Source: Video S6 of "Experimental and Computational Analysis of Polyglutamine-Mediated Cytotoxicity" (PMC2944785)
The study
The authors use live imaging of fluorescent reporters and stochastic computer modelling to examine how an expanded polyglutamine protein, the proteasome, reactive oxygen species and the stress kinase p38MAPK relate to one another in cultured human U87MG glioblastoma cells.

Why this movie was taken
It is the oxidative-stress condition in a set that also has untreated, proteasome-inhibitor and p38MAPK-inhibitor movies. Cells were transiently transfected with one construct encoding both HttQ103-YFP (huntingtin fragment with 103 glutamines; YFP channel, shown yellow/green) and mRFPu (red), a protein normally degraded quickly by the proteasome, so its level reports proteasome function. Buthionine sulphoximine (BSO, 5 mM), which depletes glutathione, was added 24 h after transfection. Single panel, merged YFP and RFP, no brightfield; widefield, 10x objective, fixed exposures. One image every 10 min for 24 h, starting about 24 h after transfection. No printed clock or scale bar.

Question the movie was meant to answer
Under BSO, do the level of the red reporter and the distribution of the YFP-tagged protein within cells change over time, and if so how and when?

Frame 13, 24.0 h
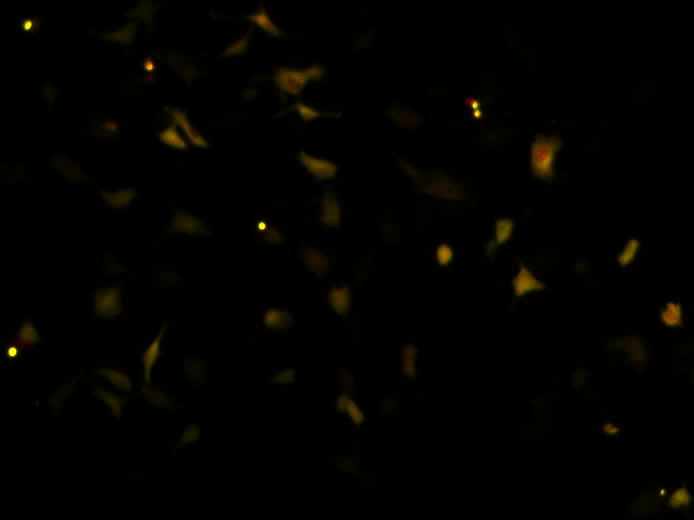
These U87MG glioblastoma cells are producing two proteins from one transfected construct, and each cell's fate depends on how it handles them. HttQ103-YFP carries a polyglutamine stretch long enough to self-associate, so it can stay soluble or be drawn into an inclusion. mRFPu carries a degradation signal and is normally ubiquitinated and destroyed by the proteasome, so its accumulation suggests that degradation is falling behind synthesis, although synthesis also differs between cells. BSO blocks glutathione synthesis; as existing glutathione is used up, reactive oxygen species should rise, and the movie tests whether this shifts mRFPu level and HttQ103 distribution.

This is an early-treatment state, not the very start: the film has already run for twelve frames, about two hours at one image per 10 min. Most expressing cells hold HttQ103-YFP diffusely through spread, often spindle-shaped bodies, with the wide brightness range expected of variable plasmid uptake. About six compact, intense YFP foci are present, most likely inclusions. Only the compact upper-right cell had any at the outset; a left-edge cell, a central cell and cells near the upper-left and lower-right corners gained theirs during those first frames. Beside some of them the rest of the cell is faint, consistent with soluble protein having been drawn in. mRFPu is modest in most cells but stands out in a few, including central, probably nuclear, regions. Inclusions this early need no oxidative stress: in other work U87MG cells expressing Htt-103 carry them by 24 h after transfection (PMC2330164).

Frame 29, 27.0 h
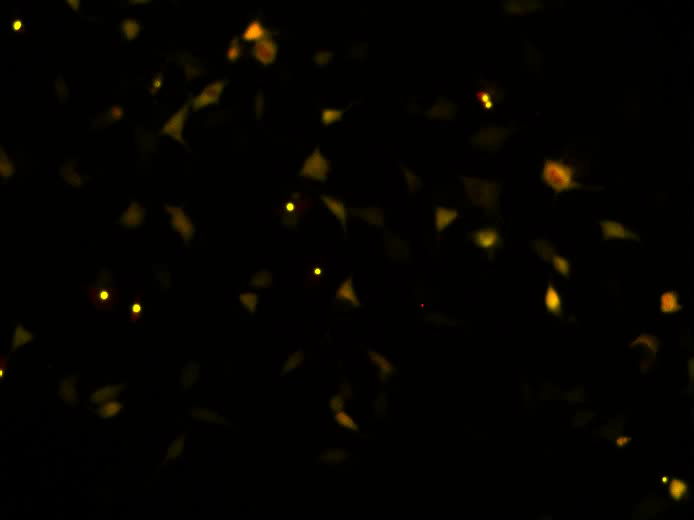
HttQ103-YFP is switching from soluble protein to inclusions one cell at a time. Three cells that were diffuse at 24.0 h now hold a single intense focus: a spindle-shaped cell and a dim cell converted by about 24.9 h, and a broad, flat cell at about 26.5 h. In the spindle and flat cells the diffuse YFP drained away within roughly half an hour of the focus appearing. This fits a rare nucleation step followed by rapid recruitment of soluble protein. The dim cell converted while several much brighter ones stayed diffuse, so expression level alone does not set the timing; chance probably contributes.

Faint mRFPu remains around the new inclusions, perhaps unmasked by YFP loss rather than newly accumulated. It looks stronger in a small cluster of non-inclusion cells, but they have also become more compact, which concentrates signal. There is no population-wide rise yet, most cells still migrate and change shape, and these conversions cannot be pinned on BSO without the untreated control.

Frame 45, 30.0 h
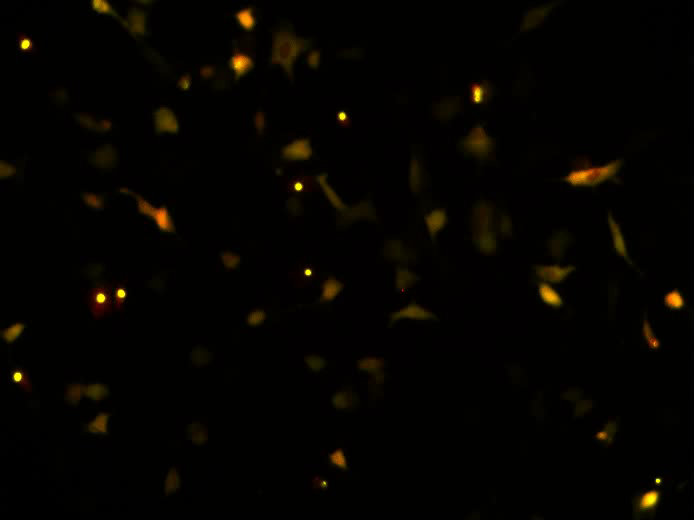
Two more cells have switched HttQ103-YFP into an inclusion, again independently of their neighbours. A compact upper-central cell is still diffuse at 28.0 h, but by 28.5 h it holds one intense focus with little diffuse YFP, repeating the fast nucleation-and-recruitment pattern. Near the bottom, a very dim cell forms a much smaller focus by about 29.1 h, probably because it has less soluble protein to feed it.

mRFPu is now rising. It strengthens around the left-hand inclusions, most clearly in the converted flat cell, whose total mRFPu signal more than doubles between 27.0 and 30.0 h. Because diffuse YFP had already drained there, and because contraction would not raise the total, this weakens my unmasking explanation and favours accumulation, perhaps from slower degradation. Two cells that come into contact also narrow and shift toward mRFPu; compaction alone should raise both proteins together. Conversely, one mRFPu-rich cell from the upper cluster spreads and dims, so shape does matter for brightness. Most cells remain diffuse and motile, but a broader shift may be starting: nearly 30% of inclusion-free cells now have a clearly raised mRFPu-to-YFP balance, against about 9% at 24.0 h.

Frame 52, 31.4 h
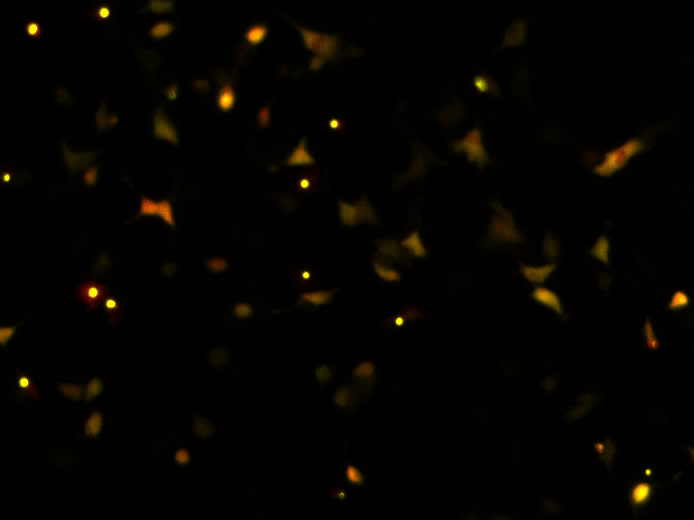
HttQ103-YFP conversion continues cell by cell, with three more diffuse cells now carrying inclusions. A bright cell at the upper-left margin acquires its focus by 30.8 h, and a much dimmer cell at the left edge by 31.0 h. A spread central cell shows the sequence best: it is essentially diffuse at 30.8 h, has a focus within still-visible diffuse YFP at 31.0 h, and has lost most of that soluble pool by 31.2 h. Growth of a nucleus by recruitment would explain this, and leaves only faint mRFPu beside the inclusion.

In the compact upper-right cell with bright YFP foci, about two thirds of the mRFPu vanishes between 30.4 and 30.6 h while its YFP total hardly changes. In the matching brightfield movie of this field the cell loses its bright, rounded outline at the same moment. Membrane rupture, with soluble reporter leaking out and aggregated HttQ103 staying behind, is the best reading; renewed proteasome function would be slower.

The mRFPu-rich contacting pair contracts, then spreads again without losing its high mRFPu relative to YFP, so compaction alone does not explain it. A small, rounded upper-central cell also nearly doubles its mRFPu without changing area. About a third of inclusion-free cells are now shifted toward mRFPu, so the rise is broader than these few examples.

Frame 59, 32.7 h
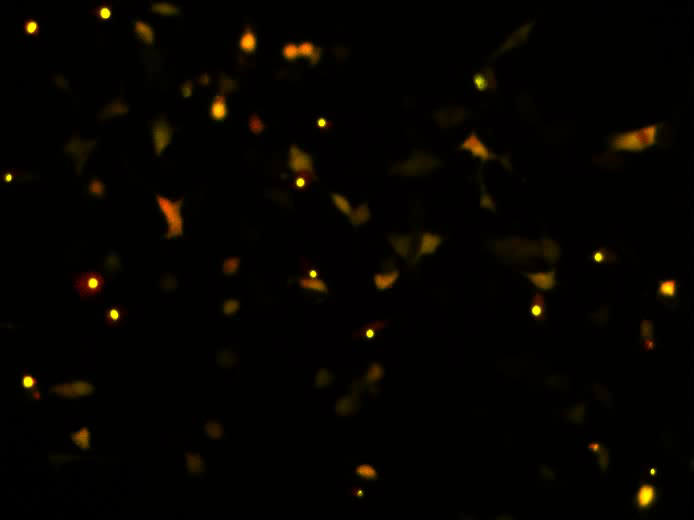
Soluble HttQ103-YFP collapses into inclusions in two more right-hand cells. The brighter one is diffuse at 31.6 h, has a small focus within a still-bright body at 31.7 h, and is dominated by it at 31.9 h; by 32.3 h little diffuse YFP remains. A dimmer neighbour stays diffuse through 32.3 h, then has a focus at 32.5 h and loses most of its remaining soluble YFP by 32.7 h. Its inclusion is smaller, supporting the idea that the soluble pool limits growth. The mRFPu visible beside the brighter cell's inclusion may simply be unmasked.

A spread cell near the top rounds up and brightens by 31.7 h, then becomes two similar round bodies by 32.5 h, most likely mitosis; the matching brightfield movie shows the same smooth, bright rounding and split. Both probable daughters remain diffuse, so this cell apparently still cycles under BSO; rounding concentrates both reporters, so its brightening need not mean proteasome failure. The mRFPu-rich contacting pair stays high, and it is no longer alone: nearly 40% of inclusion-free cells now have a raised mRFPu-to-YFP balance, a measure that rounding should not change.

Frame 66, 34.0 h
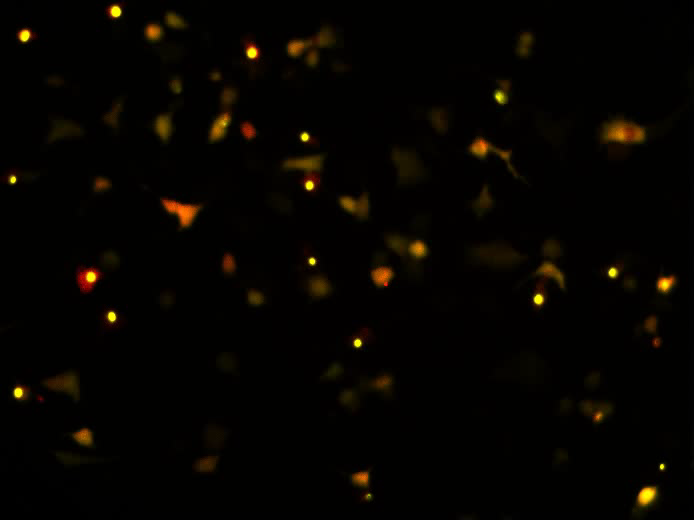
One more cell converts its soluble HttQ103-YFP into an inclusion. The bright top cell is diffuse at 32.7 h, has an intensifying core at 32.9 h and a compact focus by 33.1 h. mRFPu stays around the inclusion, so recruitment again removes mainly the polyglutamine protein.

One of the probable mitotic daughters flattens and dims by about 33.3 h while the other is still rounded at 34.0 h, and neither has an inclusion; this supports division and shows that their earlier brightness came largely from rounding. A dim spindle cell at upper right also rounds by 33.4 h and is two-lobed at 34.0 h, possibly a second division.

mRFPu intensifies around the flat cell's inclusion on the left. Its total signal climbs along with its peak, so contraction alone cannot explain it and accumulation is likely. The small, rounded upper-central cell keeps gaining mRFPu at nearly constant area. A central cell gains an mRFPu-rich spot at 33.1 h that persists; I suspect lysosomal material, because mRFP generally tolerates acidity better than YFP, though an aggregate or attached debris is possible. The contacting pair stays mRFPu-rich, and more than a third of inclusion-free cells remain shifted toward mRFPu.

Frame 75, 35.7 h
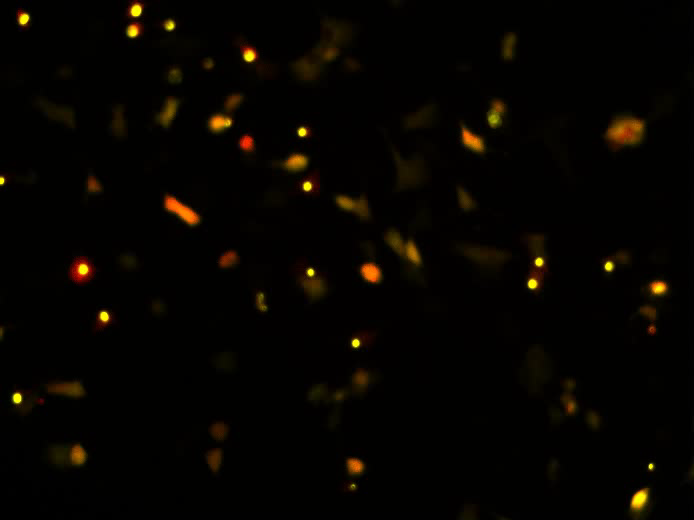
Soluble HttQ103-YFP collapses into inclusions in three more cells. The arched right-hand cell is diffuse at 34.0 h, has a focus at 34.2 h and is largely drained by 34.6 h. Two upper-left neighbours convert close together, one by 35.0 h and the other around 35.1-35.3 h. Their proximity to each other and to an older inclusion is probably coincidental; cell-to-cell seeding cannot be tested here.

A dim left-central cell behaves differently: from about 34.4 h its YFP breaks into several small patches, with little mRFPu left. Multiple small aggregates are possible, but blebbing and death seem at least as likely.

mRFPu now forms a strong halo around the left flat cell's inclusion. The total in that cell has risen about fourfold since 27.0 h, more than rounding could produce, so accumulation is the main cause. The small, rounded upper-central cell likewise gains mRFPu without shrinking. The contacting pair stays mRFPu-rich while condensing into one bar, and the central cell rounds as its mRFPu strengthens. About 40% of inclusion-free cells are shifted toward mRFPu.

The suspected second division remains likely: its two lobes flatten side by side, staying in contact, and their border is hard to see by 35.7 h.

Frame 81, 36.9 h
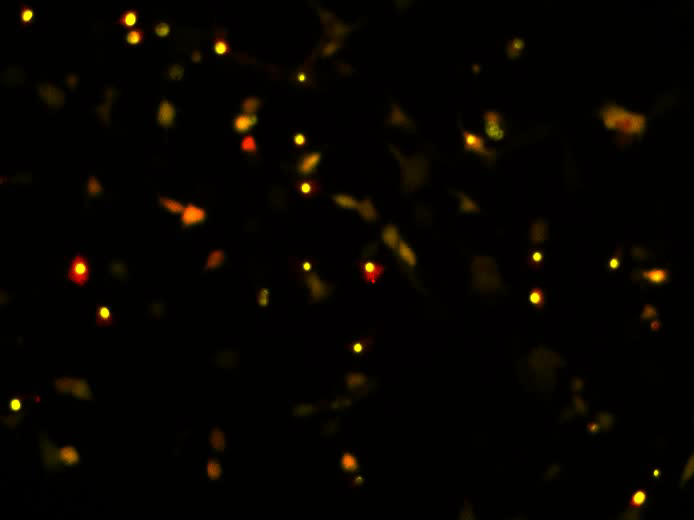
Soluble HttQ103-YFP collapses into inclusions in at least four more cells. The rounded central cell is informative because its mRFPu was already high while its HttQ103-YFP was still diffuse. A focus appears at 35.9 h and dominates the YFP by 36.1 h, leaving a strong mRFPu-filled body. Its redder appearance is therefore partly unmasking, but the mRFPu rise came before the visible inclusion, so it need not be caused by it. Oxidative stress or small, unresolved aggregates could slow degradation first.

A bright cell right of centre forms a focus by about 36.7 h and still has diffuse YFP at 36.9 h. A dim, spread cell near the top, probably one daughter of the earlier division, goes from a faint hint at 36.7 h to a small focus at 36.9 h. The bright lower-right cell condenses to a compact core with an mRFPu rim at 36.5 h.

The two-lobed upper-right pair gains a focus at about 36.3 h on one side only, while the adjoining body stays diffuse. If these are sisters, one has converted and the other has not.

The contacting pair remakes its shape, one partner rounding, yet stays mRFPu-rich without inclusions. Roughly a third of inclusion-free cells remain shifted toward mRFPu.

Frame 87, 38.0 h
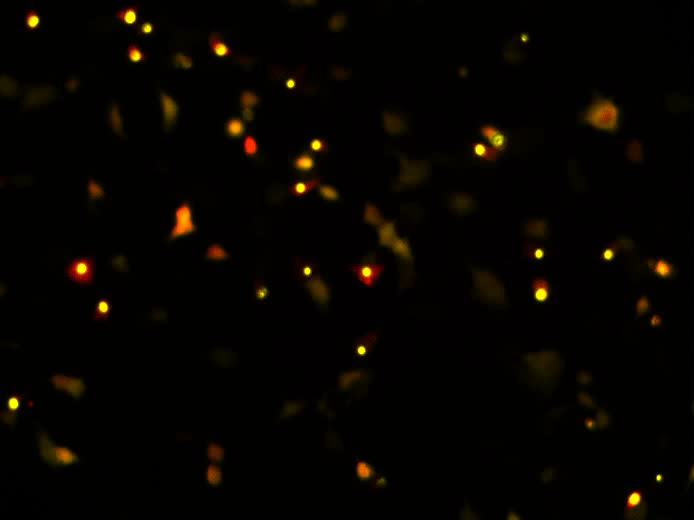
Soluble HttQ103-YFP collapses into an inclusion in another dim cell, and a second conversion becomes clear. The cell beside the upper-left inclusions is diffuse at 36.9 h and has a focus by 37.0 h, strengthening by 37.2 h. At upper right, the two-lobed pair separates from about 37.2 h into a small focus with little cytoplasmic YFP around it and a diffuse body that spreads and dims by 38.0 h. Two cells, most likely sisters, fit this better than one blebbing cell, and their opposite states suggest that nucleation timing owes much to chance. The bright cell right of centre finishes draining its soluble pool, leaving mRFPu beside the inclusion.

Inclusion formation does not promptly kill or immobilise every cell: one central inclusion-bearing cell extends an mRFPu-filled process from about 37.4 h. The left and central mRFPu halos persist without an obvious further rise. The contacting pair becomes one continuous mRFPu-rich body from 37.0 h, through tight overlap or possibly fusion, and still forms no inclusion. High mRFPu can therefore last for hours without visible aggregation. An elongated central cell also rounds by 37.4 h and its core brightens, but whether it is converting remains unclear. About a third of inclusion-free cells stay shifted toward mRFPu.

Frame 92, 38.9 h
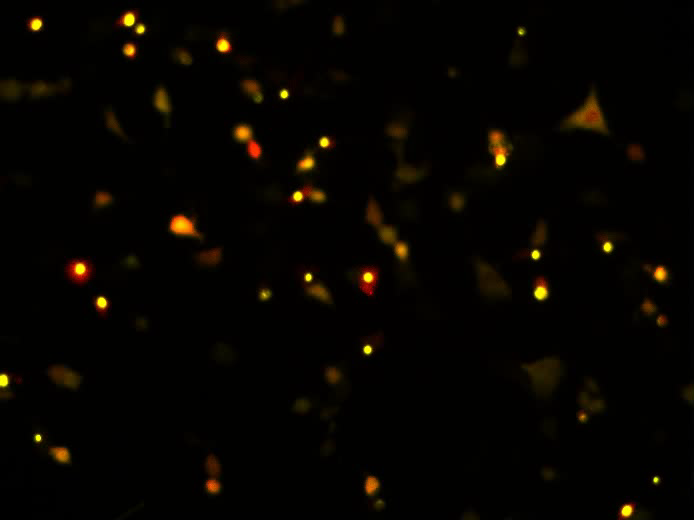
One more cell collapses its soluble HttQ103-YFP into an inclusion: the spread, dim cell at lower left has a faint focus by 38.4 h, which is distinct at 38.6 h, and its diffuse YFP is almost gone by 38.9 h. The brighter cell touching it stays diffuse, so conversion again looks cell-autonomous and not simply dose-driven.

In the right-of-centre inclusion cluster, a foamy, ring-like YFP mass shifts and turns beside a compact inclusion. The mass is the remnant of the cell that lost its mRFPu at about 30.5 h, already patchy for hours, and the inclusion belongs to a neighbour that converted recently. What is seen is therefore a dead cell's aggregate slowly loosening or fragmenting, not an inclusion dissolving in a living cell.

The fused-looking, mRFPu-rich body rounds up by 38.7 h, still without a clear inclusion; both reporters brighten, as expected from compaction. mRFPu around the central inclusion stays strong but grainy as that cell retracts, possibly reflecting vesicles or small aggregates. The bright upper-right cell spreads into a triangle, keeping an mRFPu-rich, probably nuclear, centre. The broad mRFPu shift continues, with about 45% of inclusion-free cells now affected.

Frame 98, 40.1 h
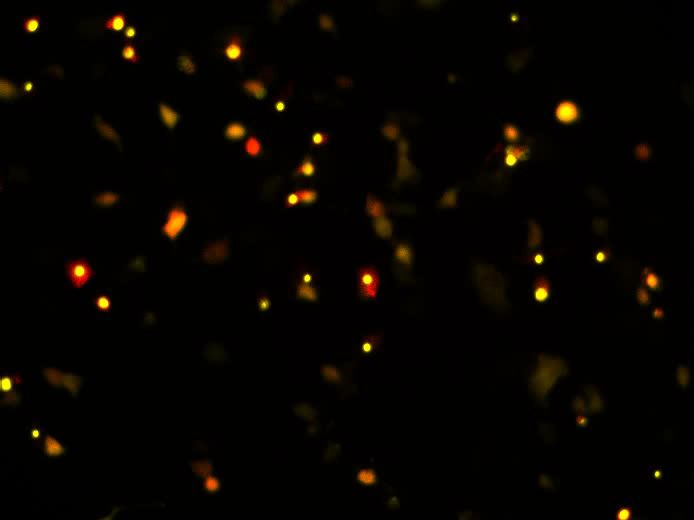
One more dim cell collapses its HttQ103-YFP into an inclusion: the elongated cell near the upper-left edge is diffuse at 38.9 h, has a faint focus by 39.1 h and a distinct one by 39.3 h, with little soluble YFP left around it. Its small inclusion again fits growth limited by the soluble pool.

The bright upper-right cell withdraws its processes, narrowing from about 39.3 h and becoming an intense sphere by 40.1 h. Its mRFPu-rich, probably nuclear, centre is no longer distinct. Mitotic entry with nuclear envelope breakdown would explain both changes, but early death or conversion is possible, and brightness from rounding could hide the centre. Division or a shrinking core would decide.

The foamy YFP remnant persists beside its neighbour's compact inclusion. A nearby dim cell extends and then shortens a long process, so it remains motile. The fused-looking, mRFPu-rich body re-elongates without an inclusion, and the left and central mRFPu halos persist. Nearly half of the inclusion-free cells now have a raised mRFPu-to-YFP balance, so the rise is gradual and broad, though far stronger in some cells than in others.

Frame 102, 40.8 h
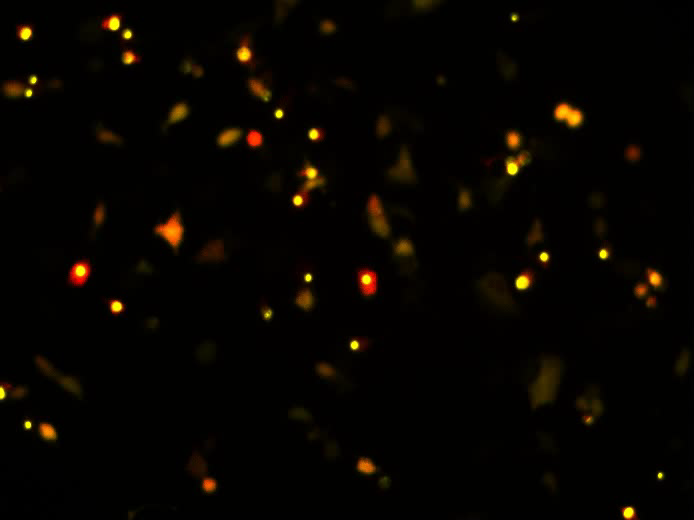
The bright upper-right cell is most likely dividing, which favours mitosis over death or conversion. It stays one sphere until about 40.4 h, looks slightly elongated at 40.6 h, and by 40.8 h is two similar, touching bodies. Both keep HttQ103-YFP diffuse, consistent with an even sharing of cytoplasm. Even a strong expresser can therefore apparently still divide without an inclusion, about 17 h into BSO, though flattening of both daughters would confirm it.

A second YFP focus becomes visible beside the old inclusion at the upper-left edge by 40.6 h. It could be a new conversion, but two overlapping inclusions drifting apart would look the same.

The right-of-centre cell that carries a large inclusion shifts position between 40.4 and 40.6 h, probably by migrating with its aggregate. The fused-looking, mRFPu-rich body spreads into a pointed star, still without an inclusion, so it probably remains adherent. The left and central mRFPu halos persist, and about half of the inclusion-free cells are now shifted toward mRFPu, with no sudden step in this interval.

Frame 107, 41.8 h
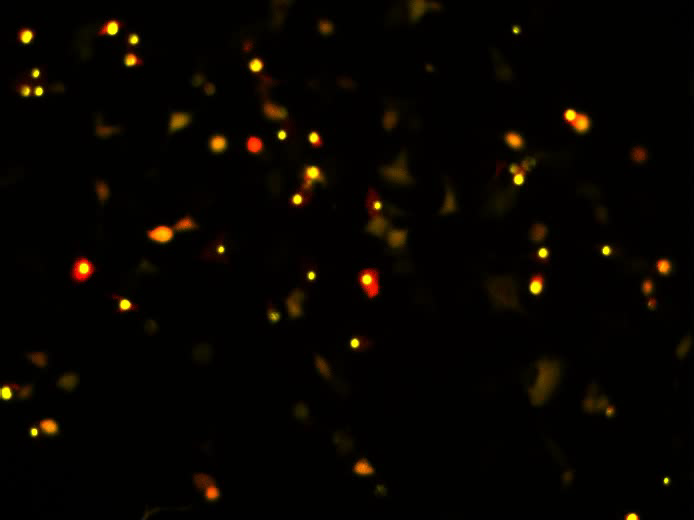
Soluble HttQ103-YFP collapses into inclusions in four more cells. The most informative is one of the two probable daughters at upper right: a focus appears by about 41.0 h and dominates that cell by 41.4 h, leaving mRFPu beside it, while its sister stays diffuse at 41.8 h. Sisters should inherit similar protein levels and BSO exposure, so their divergence supports chance nucleation, although unequal inheritance of a small, unresolved aggregate is possible. This clear two-body outcome also strengthens the case for division.

A dim central-left cell has a faint focus by 41.2 h and loses most of its soluble YFP by 41.4 h. An mRFPu-rich central cell gains one at about 41.0-41.2 h, another case in which mRFPu was high before any visible inclusion, and the diffuse cell at the upper-left edge converts by about 41.4 h.

The fused-looking body pinches from 41.4 h into two bodies joined by a narrow contact, so tight overlap now seems likelier than fusion. Neither shows an inclusion. About half of the inclusion-free cells show a raised mRFPu balance, and roughly a quarter a strong one.

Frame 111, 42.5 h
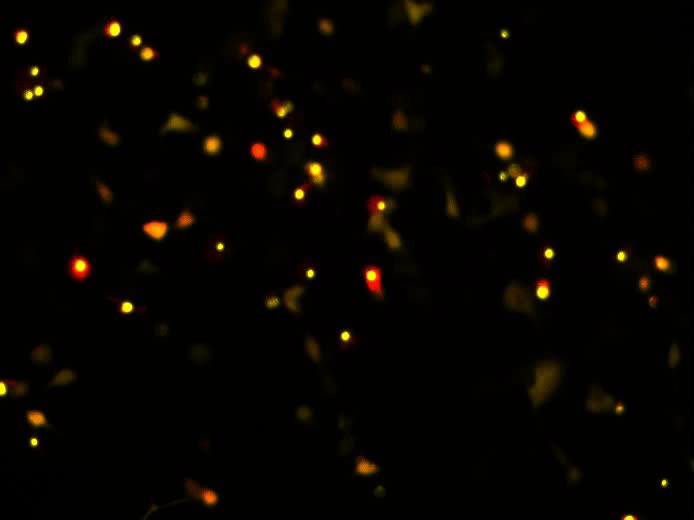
One more cell appears to collapse its soluble HttQ103-YFP into an inclusion. The upper-central, mRFPu-rich cell is still diffuse at 42.0 h, has a YFP-rich patch at one end by 42.1 h and a small focus by 42.3 h. By 42.5 h mRFPu remains mainly on the opposite side as the cell shortens. A faint YFP body overlaps the focus, so a neighbour could contribute to this pattern.

The mRFPu-rich contacting pair loses its visible bridge by 42.0 h and stays separate, so the single body I described earlier was most likely two overlapping cells rather than a fusion. Both partners remain mRFPu-rich without an inclusion.

The unconverted sister at upper right also keeps its HttQ103-YFP diffuse, now about an hour after its sister converted. Inclusion-bearing cells at upper left and right shift position, probably by migrating with their aggregates. The strong left and central mRFPu halos persist, and the wider shift holds at about half of the inclusion-free cells.

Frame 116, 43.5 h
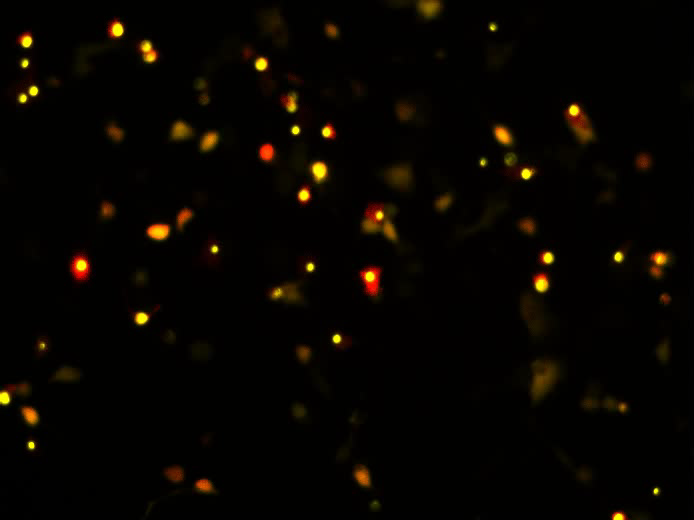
One more dim cell collapses its HttQ103-YFP into an inclusion. The mRFPu-tinged cell near the left edge is diffuse through 42.9 h, has a tiny focus by 43.1 h and keeps mRFPu around it at 43.5 h. The focus stays small, as expected from a limited soluble pool.

The unconverted sister at upper right elongates, flattens and dims while remaining diffuse. This is the post-mitotic spreading I was waiting for in one daughter, and it strengthens the case for division. It has now outlasted its sister's conversion by about two hours.

A spread cell at the top edge rounds and brightens between 43.3 and 43.5 h. Mitotic entry, detachment or early death could each explain this. At right of centre, a small inclusion moves away from the foamy YFP remnant, so the two probably belong to different cells.

The former contacting pair and a round, mRFPu-rich cell above it remain without inclusions, while the left and central mRFPu halos persist. About half of the inclusion-free cells remain shifted toward mRFPu, so the population has levelled off well above its starting state.

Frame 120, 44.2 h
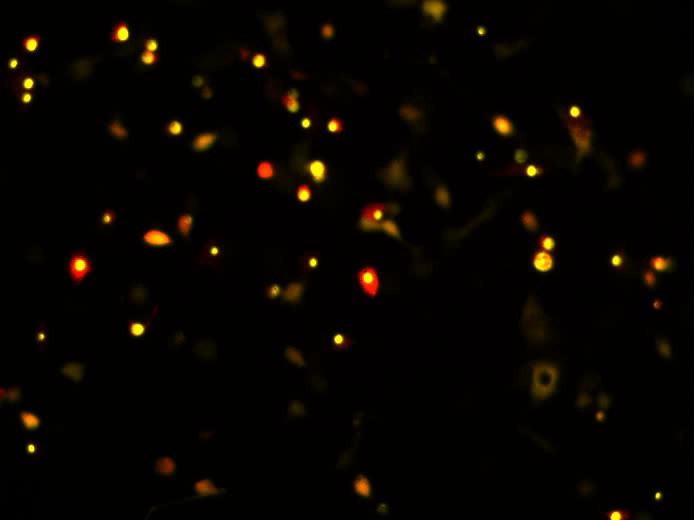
Two more cells collapse their soluble HttQ103-YFP into inclusions. The mRFPu-tinged left-hand cell gains a small focus by 43.8 h, and a brighter upper-left cell is dominated by one at 44.0 h while its touching neighbour stays diffuse.

The large inclusion-bearing cell right of centre changes abruptly. At 43.7 h it has a compact inclusion and mRFPu rim; by 43.8 h its YFP is patchy, and by 44.0 h it is a swollen, grainy sphere with almost no rim. In the matching brightfield movie it keeps a bright, round outline, unlike the cell that ruptured at about 30.5 h, so membrane rupture is not supported. Rounding and partial detachment, which would carry the inclusion out of focus, fit better; real loosening of the aggregate remains possible.

Below it, a broad, diffuse cell develops a hole that excludes both reporters from 43.7 h onward. In brightfield a round, unlabelled cell sits exactly there, so the neighbour probably presses into the labelled cell or displaces its cytoplasm; a vacuole is unlikely.

The top-edge cell becomes irregular again without dividing, making mitosis less likely. About half of the inclusion-free cells remain shifted toward mRFPu.

